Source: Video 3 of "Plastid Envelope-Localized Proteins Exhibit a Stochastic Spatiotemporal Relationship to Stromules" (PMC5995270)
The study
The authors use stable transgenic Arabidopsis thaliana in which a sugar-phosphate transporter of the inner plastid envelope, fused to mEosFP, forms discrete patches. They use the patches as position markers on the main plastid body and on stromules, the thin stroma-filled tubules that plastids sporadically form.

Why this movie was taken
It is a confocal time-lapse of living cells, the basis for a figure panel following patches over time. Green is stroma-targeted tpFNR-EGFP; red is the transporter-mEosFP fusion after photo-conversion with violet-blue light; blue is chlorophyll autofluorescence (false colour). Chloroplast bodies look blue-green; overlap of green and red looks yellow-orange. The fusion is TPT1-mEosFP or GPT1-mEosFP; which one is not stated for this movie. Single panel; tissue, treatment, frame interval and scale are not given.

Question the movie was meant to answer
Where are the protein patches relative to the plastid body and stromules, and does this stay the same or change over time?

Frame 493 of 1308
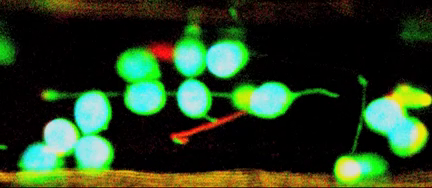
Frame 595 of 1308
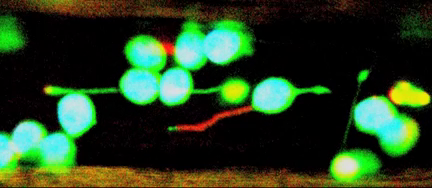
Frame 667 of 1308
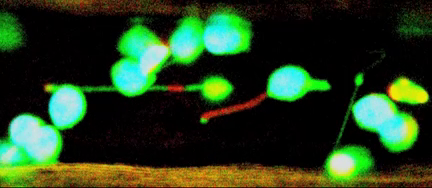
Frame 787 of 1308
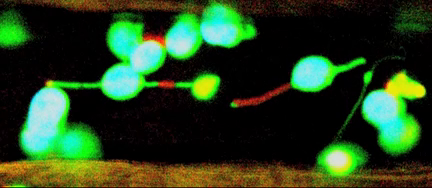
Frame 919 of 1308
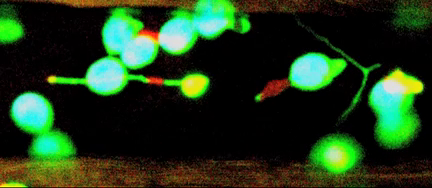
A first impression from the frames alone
Transporter-rich tubule stays almost free of stromal EGFP even when it becomes wide. Seen: the tubule shortens into a broad spindle (893-968) and then a knob (1042-1087), yet shows little EGFP, while a much thinner bead at its tip and the thin stromules elsewhere show EGFP clearly. Inference: too small a lumen for a narrow tube cannot explain the wide stages. The patch may be stacked, flattened or folded inner envelope that excludes stroma, or it may lack an open lumen. Overexpression of the fusion could cause this.

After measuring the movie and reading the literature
Widened transporter-rich plastid tubule still lacks stromal marker
In one chloroplast, a tubule packed with an over-produced envelope transporter doubled in width as it shortened, yet its faint green signal did not rise as it would if stroma were filling it; the paper already describes such stroma-poor bulges as over-expression artefacts.

What could not be tested comes first: there is no second stromal marker, outer-envelope marker, z-stack, raw channel data or electron microscopy. 'Free of EGFP' therefore means not detected, and the narrow-to-wide change is one event in one tubule of one movie.

Stromules should be stroma-filled. Here a chloroplast extends an ordinary green arm and an arm whose envelope is loaded with transporter-mEosFP. As the red arm shortens, its width doubles from 6.7 to 13.5 px, roughly 0.75 to 1.5 µm by my scale estimate. If an open lumen were swelling, green should rise. In unique frames it falls, 35.7 to 31.2 to 25.8, at a green/red ratio of 0.24 to 0.22. Adding width to a fit of green on red gives a slightly negative term. The same frames hold smaller objects with clear EGFP: the tip bead (210-233) and thin stromules, mostly 80-147. The observation stands.

Several measurements weaken a stronger claim. Restricted fits leave a positive intercept, and green/red rises slightly to 0.257 at the knob. Green/red differs between domains (0.10-0.25), so the residual green is not a single crosstalk constant. In Video 2 green and mask width correlate positively (r=+0.59), perhaps because the tubule crosses other plastids. Video 4's patches are orange, not stroma-poor red. Contrast was edited.

A membrane-rich, stroma-poor inner-envelope domain fits best. Stacked, flattened and folded forms cannot be separated. The bead, once at the tip, later lies at the base while a red finger extends, which allows a tube folded on itself; then apparent width is not lumen width and the reader's argument loses force.

Red, stroma-poor domains appear in 2 of 3 other movies, but 0 of 3 show the widening.

The paper already reports ectopic bulges and protrusions with stroma undetected or only at the far end, infers low stroma filling in Fig 2C, prints this very broad stage in Fig 3A panels 6-7, attributes patches to over-expression with inner-membrane proliferation and excludes stroma-free protrusions from counts. Fig 1 and Fig 4 add nothing on this. A 2016 review describes extra inner membrane layers on over-expression. Only the width-resolved measurement in one tubule is left as new, so I score it low.

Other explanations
The first two overlap the main class. (1) Flattened sac or ribbon seen face on (about 35%): length halves while projected area falls only about 25%; no edge-on view or z data.
(2) Tube folded or coiled upon itself below resolution (about 25%): tip hooked at 448-484, bead shifts from tip to base by 1114-1162; no strands resolved at 895-931. If so, each strand may stay narrow and the argument that narrowness cannot explain the dark wide stage fails.
(3) Open tube whose EGFP is dimmed by display clipping, or in part by FRET to red mEosFP (about 15%): contrast was edited, and the paper says large red patches often obscure the stroma; but the green channel alone stays low while small green objects in the same frames are bright.
(4) Outer-envelope-only or intermembrane-space protrusion (about 10%): the fusion is an inner-envelope protein and a stromal bead sits at the tip; no outer-envelope marker to exclude it.
(5) Focus or bleaching (under 5%): bead and neighbouring stromules stay bright; the focus slip at 1126 is brief.

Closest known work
Nearest opened: PMC5995270 (the source). Same: bulges and protrusions with stroma undetected or only at the far end, and the over-expression explanation. Different: no width series. What is left as new is one tubule's width-resolved green measurement. PMC4719081 (2016 review, passages opened): over-expressed inner-envelope AtTIC40:GFP forms multiple membrane layers inside the envelope, citing Breuers et al. 2012; same mechanism class, no moving tubule measured. PMC3355811 (Breuers et al. 2012): tried, not in the collection, so unread. Singh et al. 2008, cited in the source: not found, unread.

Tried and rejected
Projected area as proof of architecture: rejected (area falls about 25%, bleaching and threshold affect it). Hollow-tube rim test: no red rims, but compression and focus depth weaken it; a faint green dip at the spindle centre (31 against about 36 at the brighter edge peak) was not interpreted. Bleaching reference: the in-line patch's red rose and fell (106-181), so no correction made. First Video 2 masks included wall signal; the stricter repeat gave r=+0.59 between mask width and green, reported as against. 'Residual green is a fixed spectral fraction everywhere': rejected, since it differs between domains. Left-edge tubule (G 43.7 to 44.9 from narrow to wide) has clipped red and was not used.

